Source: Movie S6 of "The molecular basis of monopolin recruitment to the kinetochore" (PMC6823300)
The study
The authors examine how the monopolin subunit Csm1 binds the kinetochore protein Dsn1, and test in budding yeast how mutations in the Dsn1 N-terminal region affect sister kinetochores in meiosis.

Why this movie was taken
It is one of a set of live movies of DSN1 mutants. These Saccharomyces cerevisiae cells (SK1, strain AMy27009) carry DSN1-S109D S110D, two serines changed to aspartate to mimic phosphorylation. CEN5-GFP (cyan) is heterozygous and marks the centromeres of one sister chromatid pair; Mtw1-tdTomato (red) labels kinetochores and is used to follow meiotic progression. The methods describe Pds1-tdTomato in such strains too, but this legend does not mention it. Single panel, cells labelled A, B and C. Imaging began after about 2 h in sporulation medium; maximum projection of 8 z-sections, contrast adjusted. Related images are 15 min apart; the clock and scale bar (apparently 2 µm) are hard to read.

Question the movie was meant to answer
In each labelled cell, do the CEN5-GFP-marked sister centromeres go to the same pole or to opposite poles in anaphase I?

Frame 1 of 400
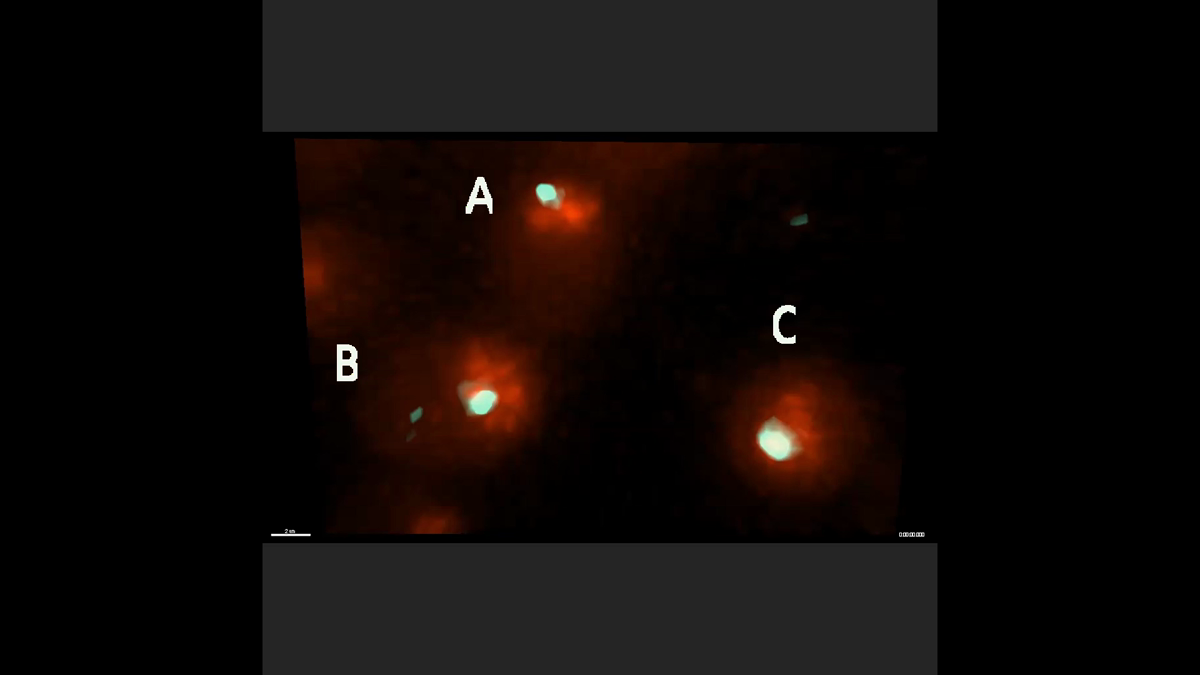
These are budding yeast cells early in meiosis I, the division in which homologous chromosomes part while sister chromatids stay together. Normally, monopolin clamps the two sister kinetochores into one unit by linking its Csm1 subunit to Dsn1, a subunit of the Mtw1 (MIND) complex, so that both sisters attach to microtubules from the same pole. Cohesin protected near the centromere keeps them paired until meiosis II. Here two serines in the N-terminal region of Dsn1 are aspartates, testing whether a phosphomimetic version still supports this co-orientation. Because only one homolog carries CEN5-GFP, two GFP foci at opposite poles in anaphase I would mean the sisters had been pulled apart; GFP at one pole only would mean they co-segregated.

None of the three cells has reached anaphase I. Each holds one compact CEN5-GFP focus, so its sister centromeres are still together or too close to resolve. Mtw1-tdTomato forms a single broad, patchy region beside that focus, without two well-separated kinetochore masses. The wide glow in B and C suggests kinetochores not yet gathered tightly, probably in prophase I, although Pds1-tdTomato, if present, could add nuclear signal. Cell A's signal is more compact, with uneven lobes, but doesn't establish a later stage. Orientation can't be judged yet.

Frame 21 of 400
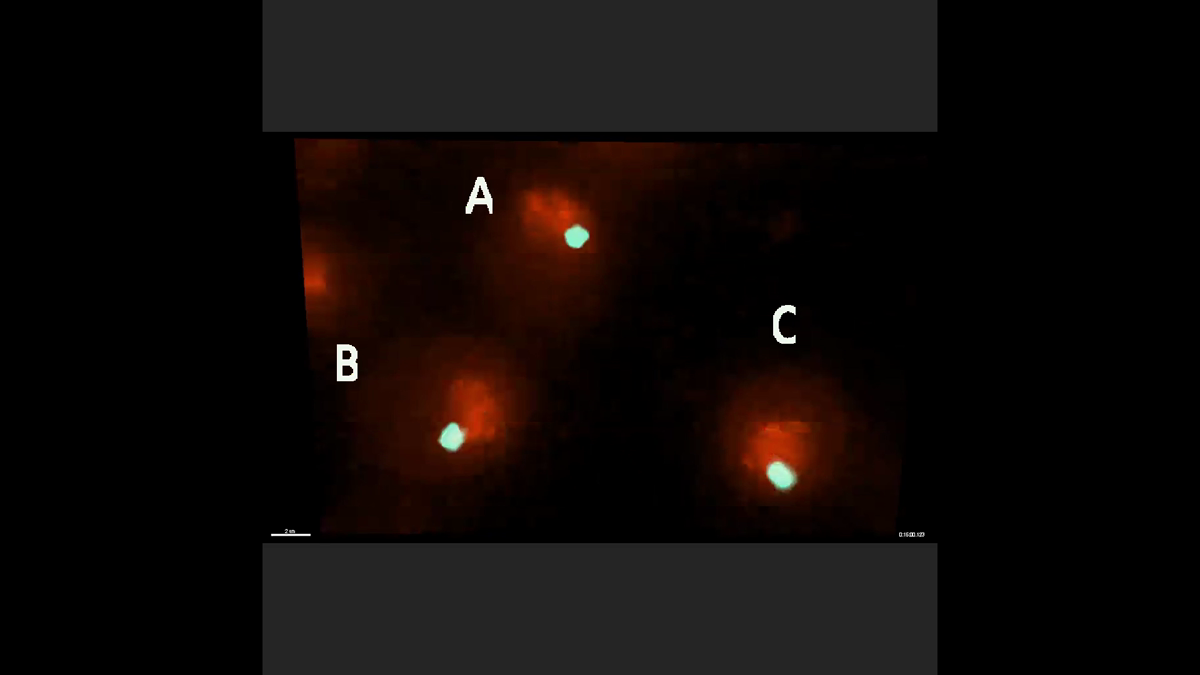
All three cells still appear to be in prophase I, with sister CEN5 centromeres held together while the chromosomes move around the nucleus. Fifteen minutes on by the clock, each cell keeps a single compact CEN5-GFP focus, and Mtw1-tdTomato remains one patchy mass that has not divided into two poles. In A the focus has gone from one side of the kinetochore mass to nearly the opposite side. In B and C it has also shifted and now sits at the mass's edge.

In other work on yeast prophase I, telomeres coupled through the nuclear envelope to actin cables drag chromosomes about, while centromeres are freed from their cluster at the spindle poles. That could explain CEN5's repositioning, but nuclear rotation or whole-cell drift would look similar at this sampling. The sisters moving as one spot fits intact cohesion; it doesn't yet test co-orientation, which needs spindle pulling in anaphase I.

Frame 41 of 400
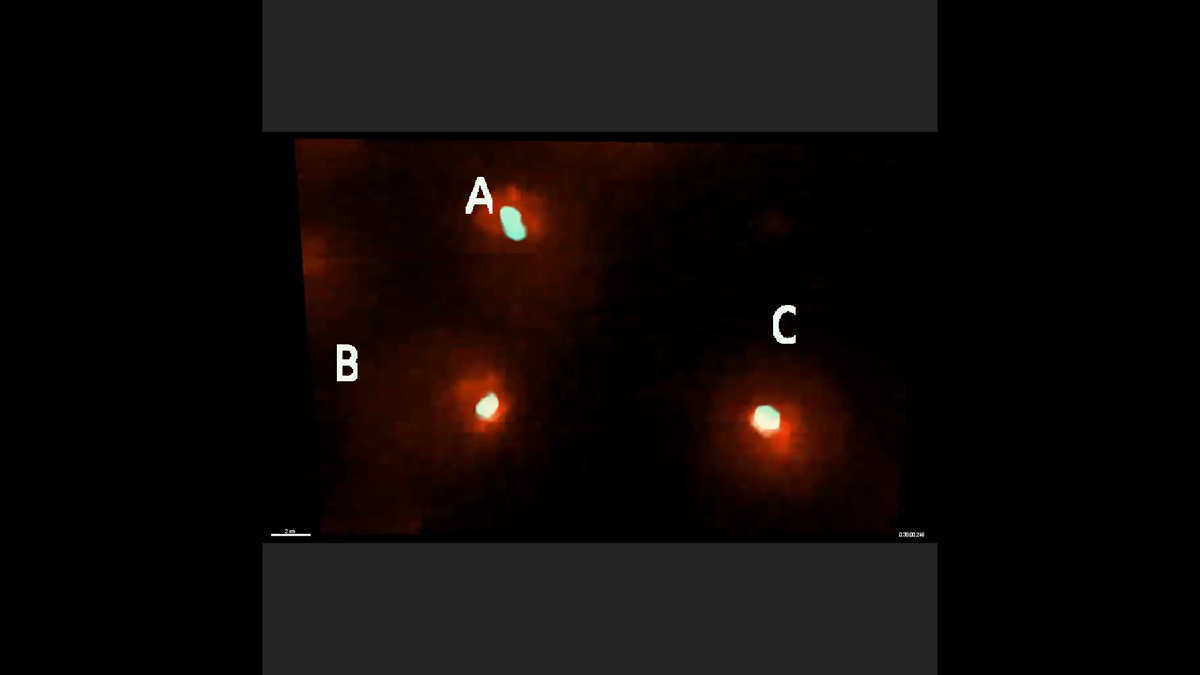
Kinetochores in B and C appear to be drawing together, with CEN5 now among them. The brightest Mtw1-tdTomato is tighter and coincides with the CEN5-GFP focus, which sat at the edge of a patchier mass 15 minutes earlier. This could be the start of prophase I exit. In other work, the outer kinetochore is rebuilt then, and microtubules gather centromeres near the spindle poles, when monopolin also loads on Dsn1. One time point can't establish that: prophase motion could also bring CEN5 over the mass in projection.

In A, the CEN5 focus has moved again and lengthened into a single, slightly waisted body, with fainter Mtw1 around it. The sister centromeres may be slightly apart, or the locus may have moved while the z-sections were taken. They have not resolved into two foci, and no cell has two Mtw1 poles, so this isn't anaphase I and co-orientation remains untested.

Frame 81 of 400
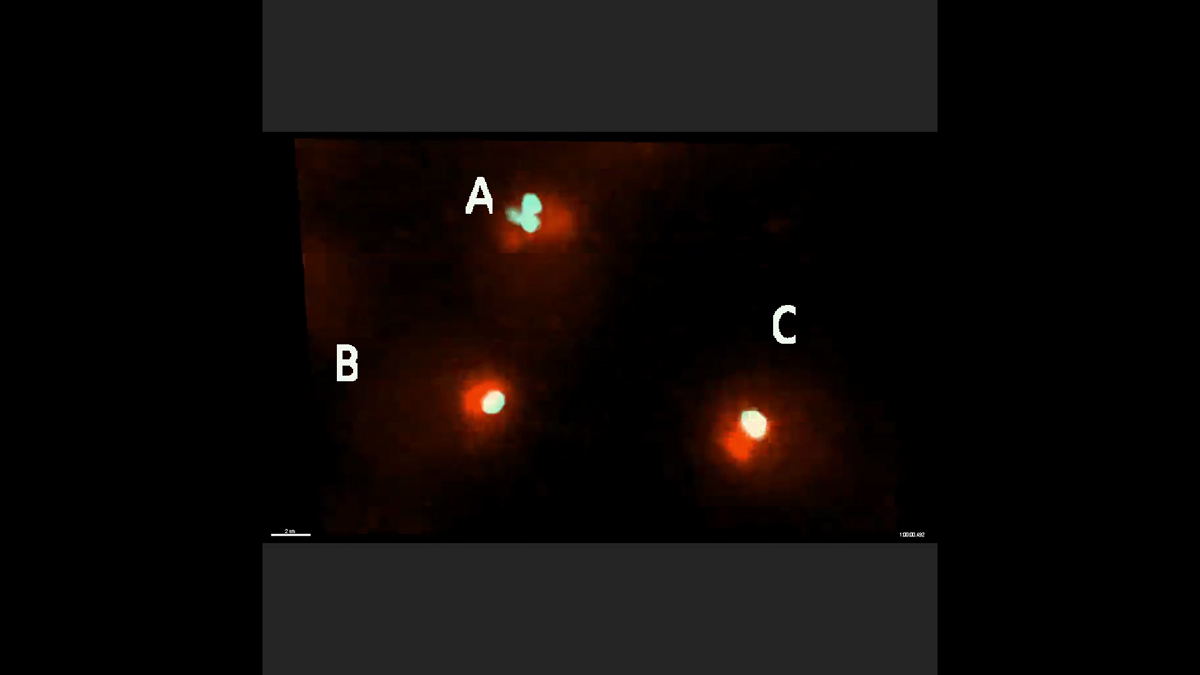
Cells B and C appear to be moving towards metaphase I ahead of A. Their Mtw1-tdTomato has become brighter and more concentrated, as expected if kinetochores are gathering on a short spindle. B showed it first: 15 minutes ago its Mtw1 had drawn into a short bar, with CEN5 at one end and a second lobe about 1.3 µm away, though it looks more compact again now. In C, a bright Mtw1 lobe now lies roughly 1 µm from the Mtw1-rich CEN5 focus. Both could be the two kinetochore clusters of a short bipolar spindle, though a single uneven cluster remains possible. CEN5-GFP stays one compact focus in both, so the sisters remain together.

A still looks like prophase I, with dim, patchy kinetochores. Its CEN5 signal, a single spot at the edge of that mass 15 minutes ago, is now three-lobed. One sister pair can't supply three loci, so the centromeres were probably moving while successive z-sections were collected. That makes motion the likelier explanation for the earlier elongation too, rather than sister separation. No cell is in anaphase I.

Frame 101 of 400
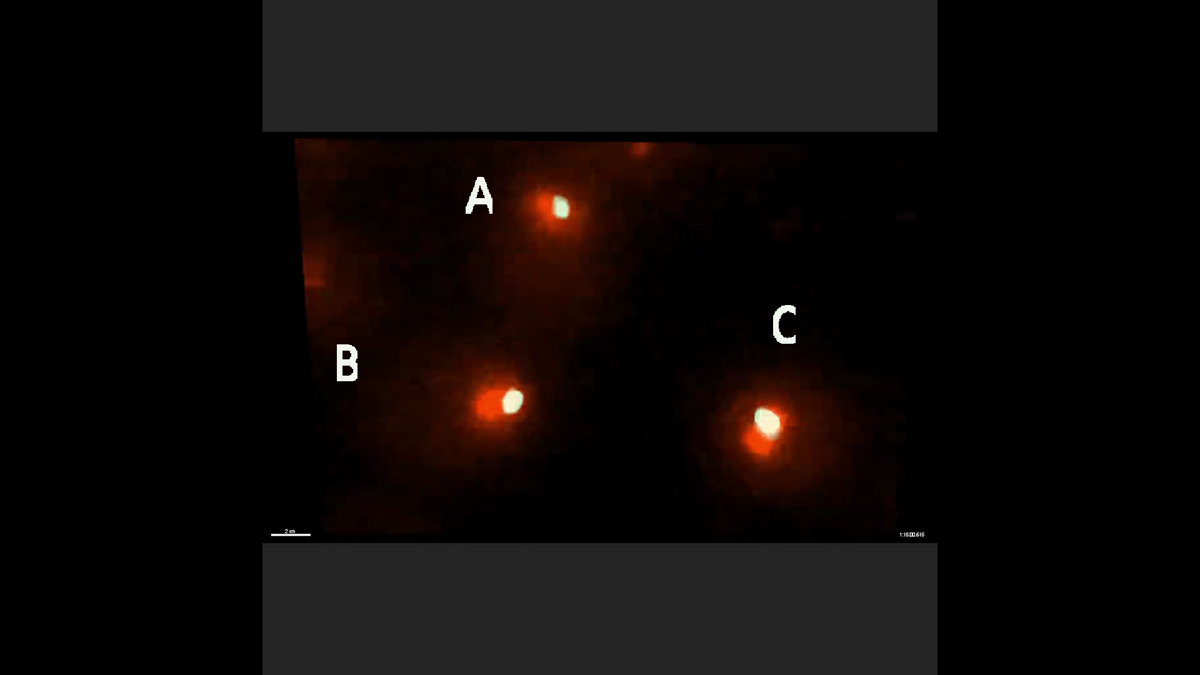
Cell A now seems to be following B and C out of prophase I. Its Mtw1-tdTomato has condensed from dim patches into a brighter, smaller mass, as expected if microtubules are gathering its kinetochores. Its three-lobed CEN5 signal has become one compact focus at the edge of that mass, which supports motion during the z-sections rather than sister separation.

B again shows the arrangement it had 30 minutes ago, and now resembles C: an Mtw1 lobe on one side and the CEN5 focus, overlapping Mtw1, about 1 µm away. In C that spacing has not grown in 15 minutes. Both probably have short metaphase I spindles, with homologs pulled toward opposite poles while cohesin and crossovers resist, although a single uneven kinetochore cluster remains possible.

CEN5 lying toward one end as a single focus would fit sisters attached to the same pole. It isn't proof: cohesin could also hold wrongly bioriented sisters too close to resolve. No cell has entered anaphase I.

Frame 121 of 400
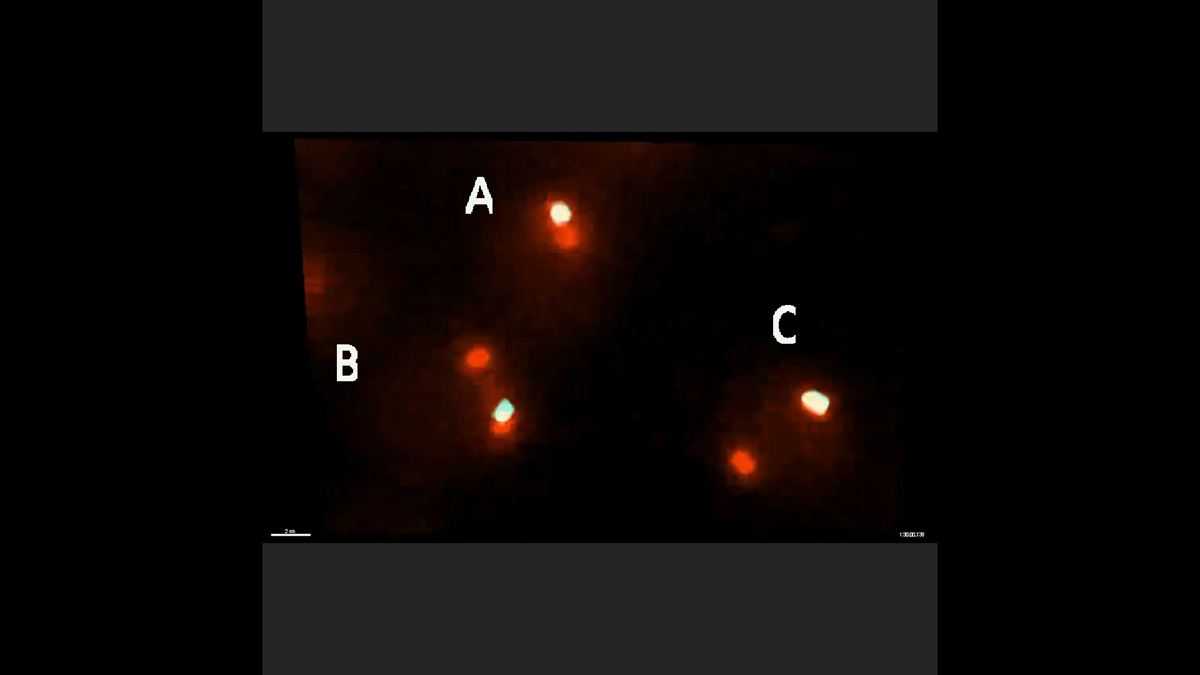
Cells B and C have entered anaphase I, and in both the CEN5 sister centromeres have gone to the same pole. Over 15 minutes their kinetochores parted into two Mtw1-tdTomato clusters, just over 3 µm apart in B and nearly 5 µm in C, with CEN5-GFP at only one. Separase presumably cut arm cohesin, releasing the crossover-linked homologs, while centromeric cohesin stayed protected. This split supports the short metaphase spindles suggested earlier. The haze around the kinetochores has also faded, as Pds1 destruction would predict if it is tagged here.

These two cells therefore show that the Dsn1 phosphomimetic can support co-orientation, though they can't give its error rate. In B, CEN5 sits slightly inward of its pole's Mtw1 cluster, so it may be lagging, or moving while the z-sections were taken; it has not split between poles.

A now has the paired arrangement B and C showed before anaphase, with CEN5 and an Mtw1 lobe about 1.2 µm apart, so it is probably in metaphase I and remains unscored.

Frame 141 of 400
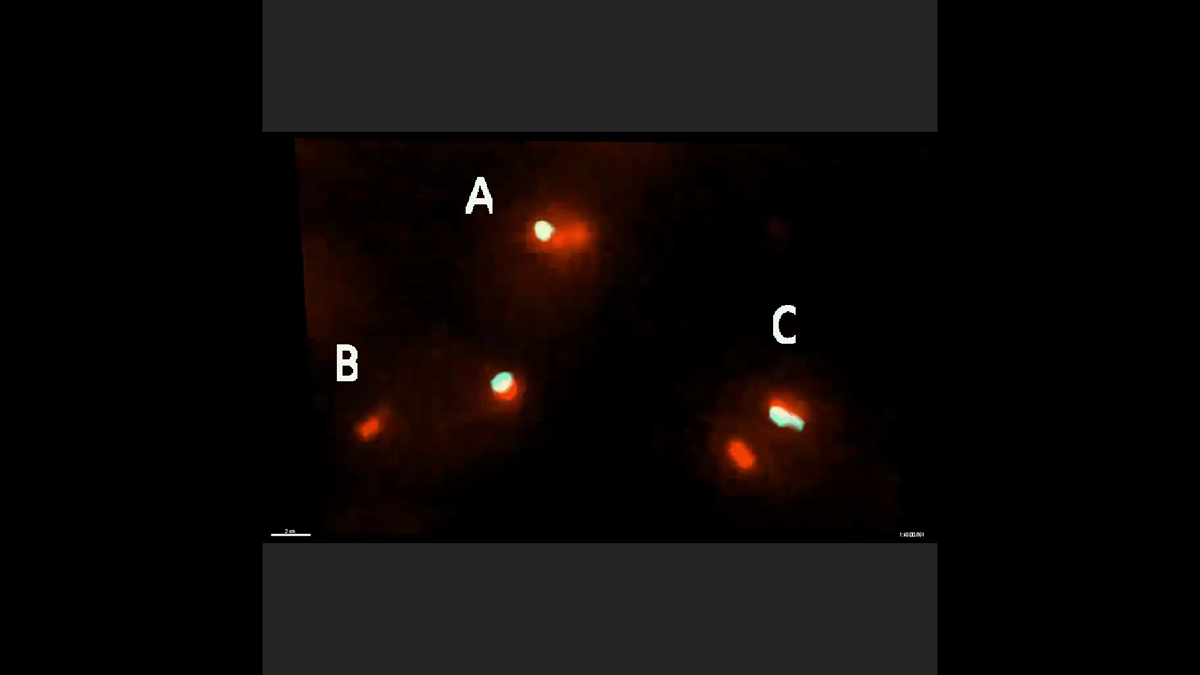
Cell B has carried on into late anaphase I. Its spindle has presumably elongated, since the two Mtw1-tdTomato clusters have gone from just over 3 to 7 µm apart. CEN5-GFP has travelled with one cluster as a compact focus on its inner side, so the sisters kept pace with their pole, which makes the earlier suggestion of lagging less likely.

In C the clusters have drawn closer, from nearly 5 to about 3 µm. The anaphase I spindle may have disassembled, letting the chromosome masses relax within the undivided nucleus, though tilting would also shorten the projection. C's CEN5 is stretched into two joined lobes beside one cluster, roughly across the line between clusters, and both clusters look elongated. This may be sisters beginning to come under tension on a meiosis II spindle, or motion between z-sections. Both lobes stay on one side, so co-segregation in meiosis I stands.

A probably remains in metaphase I. Its Mtw1 has spread to almost 2 µm from the single CEN5 focus at one end, without separating cleanly, so it is still unscored.

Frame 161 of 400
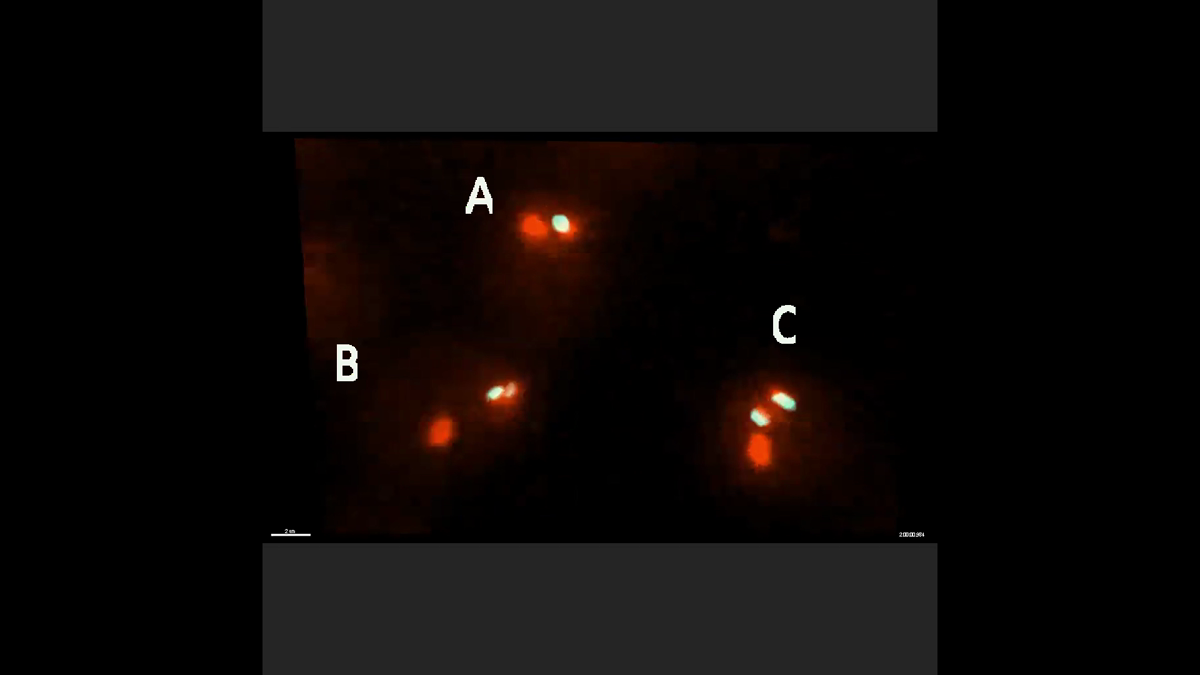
Cell C has entered meiosis II, and its sister CEN5 centromeres are now being pulled apart. The two joined CEN5-GFP lobes have resolved into two foci about 1.5 µm apart, each with its own Mtw1-tdTomato, while the other homolog's cluster remains a separate, elongated mass. This favours sister tension over motion between z-sections as the cause of the earlier stretching. The sisters may be stretched on a metaphase II spindle or just starting anaphase II, which would require loss of the protected centromeric cohesin. Their separation follows co-segregation in meiosis I, so that result stands.

B appears to be one step behind. Its clusters have drawn back from about 7 to under 4 µm, as C's did, probably after anaphase I spindle disassembly, and its CEN5 signal is now two touching foci at the same cluster.

A's kinetochores form two distinct clusters about 1.5 µm apart, consistent with metaphase I. CEN5 has switched ends, through spindle rotation or reattachment of that homolog to the other pole, so A is still unscored.

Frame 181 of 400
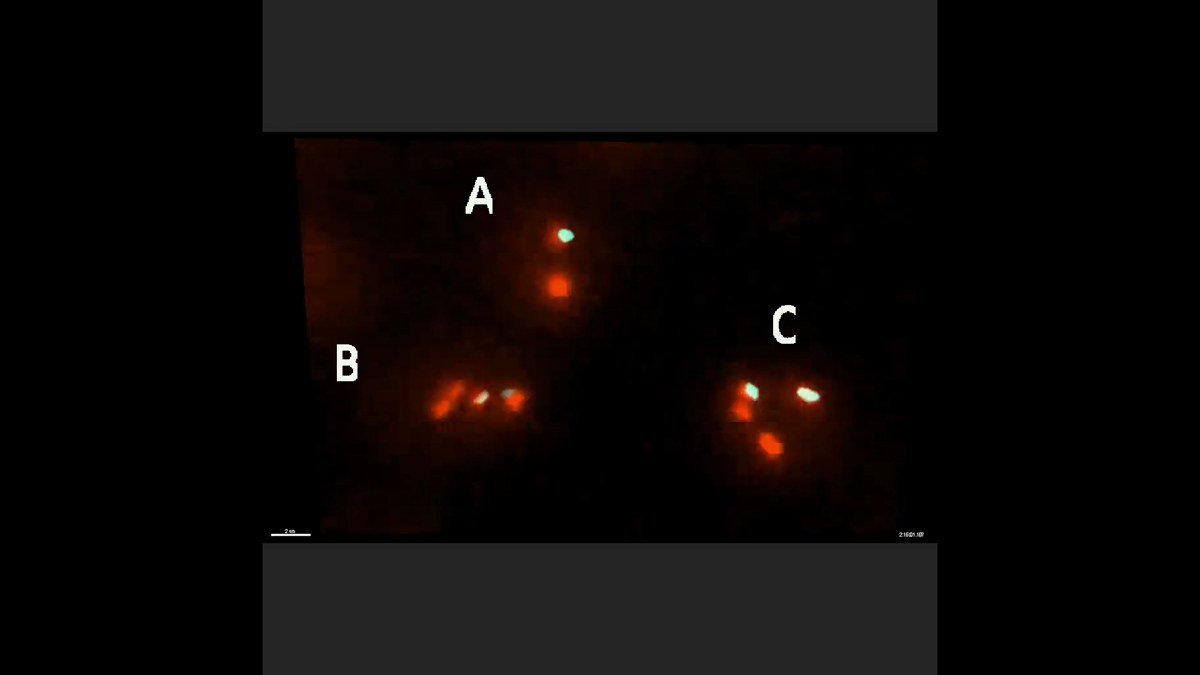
Cell C has entered anaphase II. Its sister CEN5 centromeres have moved from about 1.5 to nearly 3 µm apart, and the other homolog's cluster has split in two, giving four Mtw1-tdTomato masses, two of them with CEN5-GFP. Separase has presumably now cut the centromeric cohesin that was protected through meiosis I, releasing sisters pulled from opposite poles.

B is about where C was 15 minutes ago. Its touching CEN5 foci are now about 1.5 µm apart, each with Mtw1, and its other cluster has stretched into a bar. Sisters on both spindles are probably under tension in metaphase II, or just starting anaphase II.

A has probably begun anaphase I. Its two kinetochore clusters have moved from about 1.5 to 2.6 µm apart along a rotated axis, and CEN5 remains one focus at one of them. Its sisters therefore appear to be co-segregating, as in B and C, though wider separation would make this firmer.

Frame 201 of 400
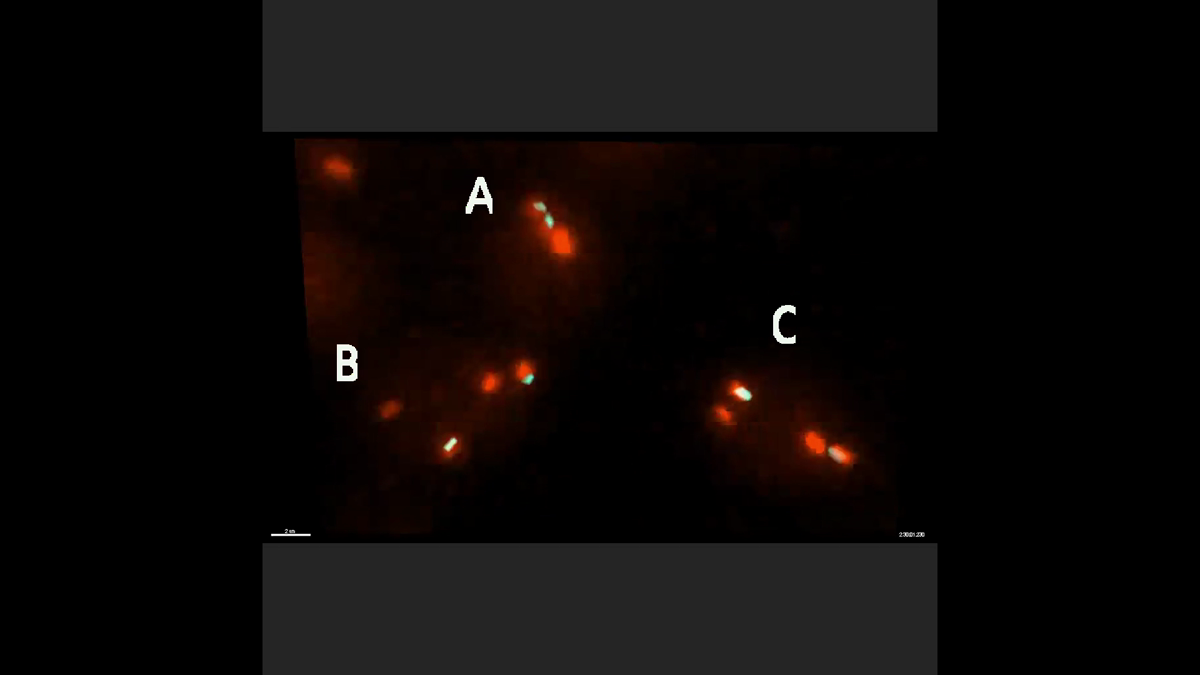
Cells B and C are both well into anaphase II, completing the separation of sister centromeres that had stayed together in meiosis I. B has caught up: its CEN5-GFP foci have gone from about 1.5 to 5 µm apart in 15 minutes, and its other homolog's bar-shaped cluster has split. C's foci have moved from nearly 3 to almost 6 µm. Each cell now has four Mtw1-tdTomato masses, two carrying CEN5, as expected when two meiosis II spindles elongate together after centromeric cohesin is cleaved.

A now looks much as B did 15 minutes ago, so it has most likely left anaphase I and put its sisters under tension in metaphase II. Its kinetochore clusters have drawn in from about 2.6 to 2 µm, and CEN5 has become two foci nearly 1 µm apart, one at the fainter cluster and one about halfway toward the other, which is a brighter, elongated mass without CEN5. B's inner sister also lay about halfway to an elongated cluster. That would make the single CEN5 focus A showed 15 minutes ago a real co-segregation. Sisters stretched on a meiosis I spindle by wrong, opposite-pole attachments could look similar, so A's score remains provisional.

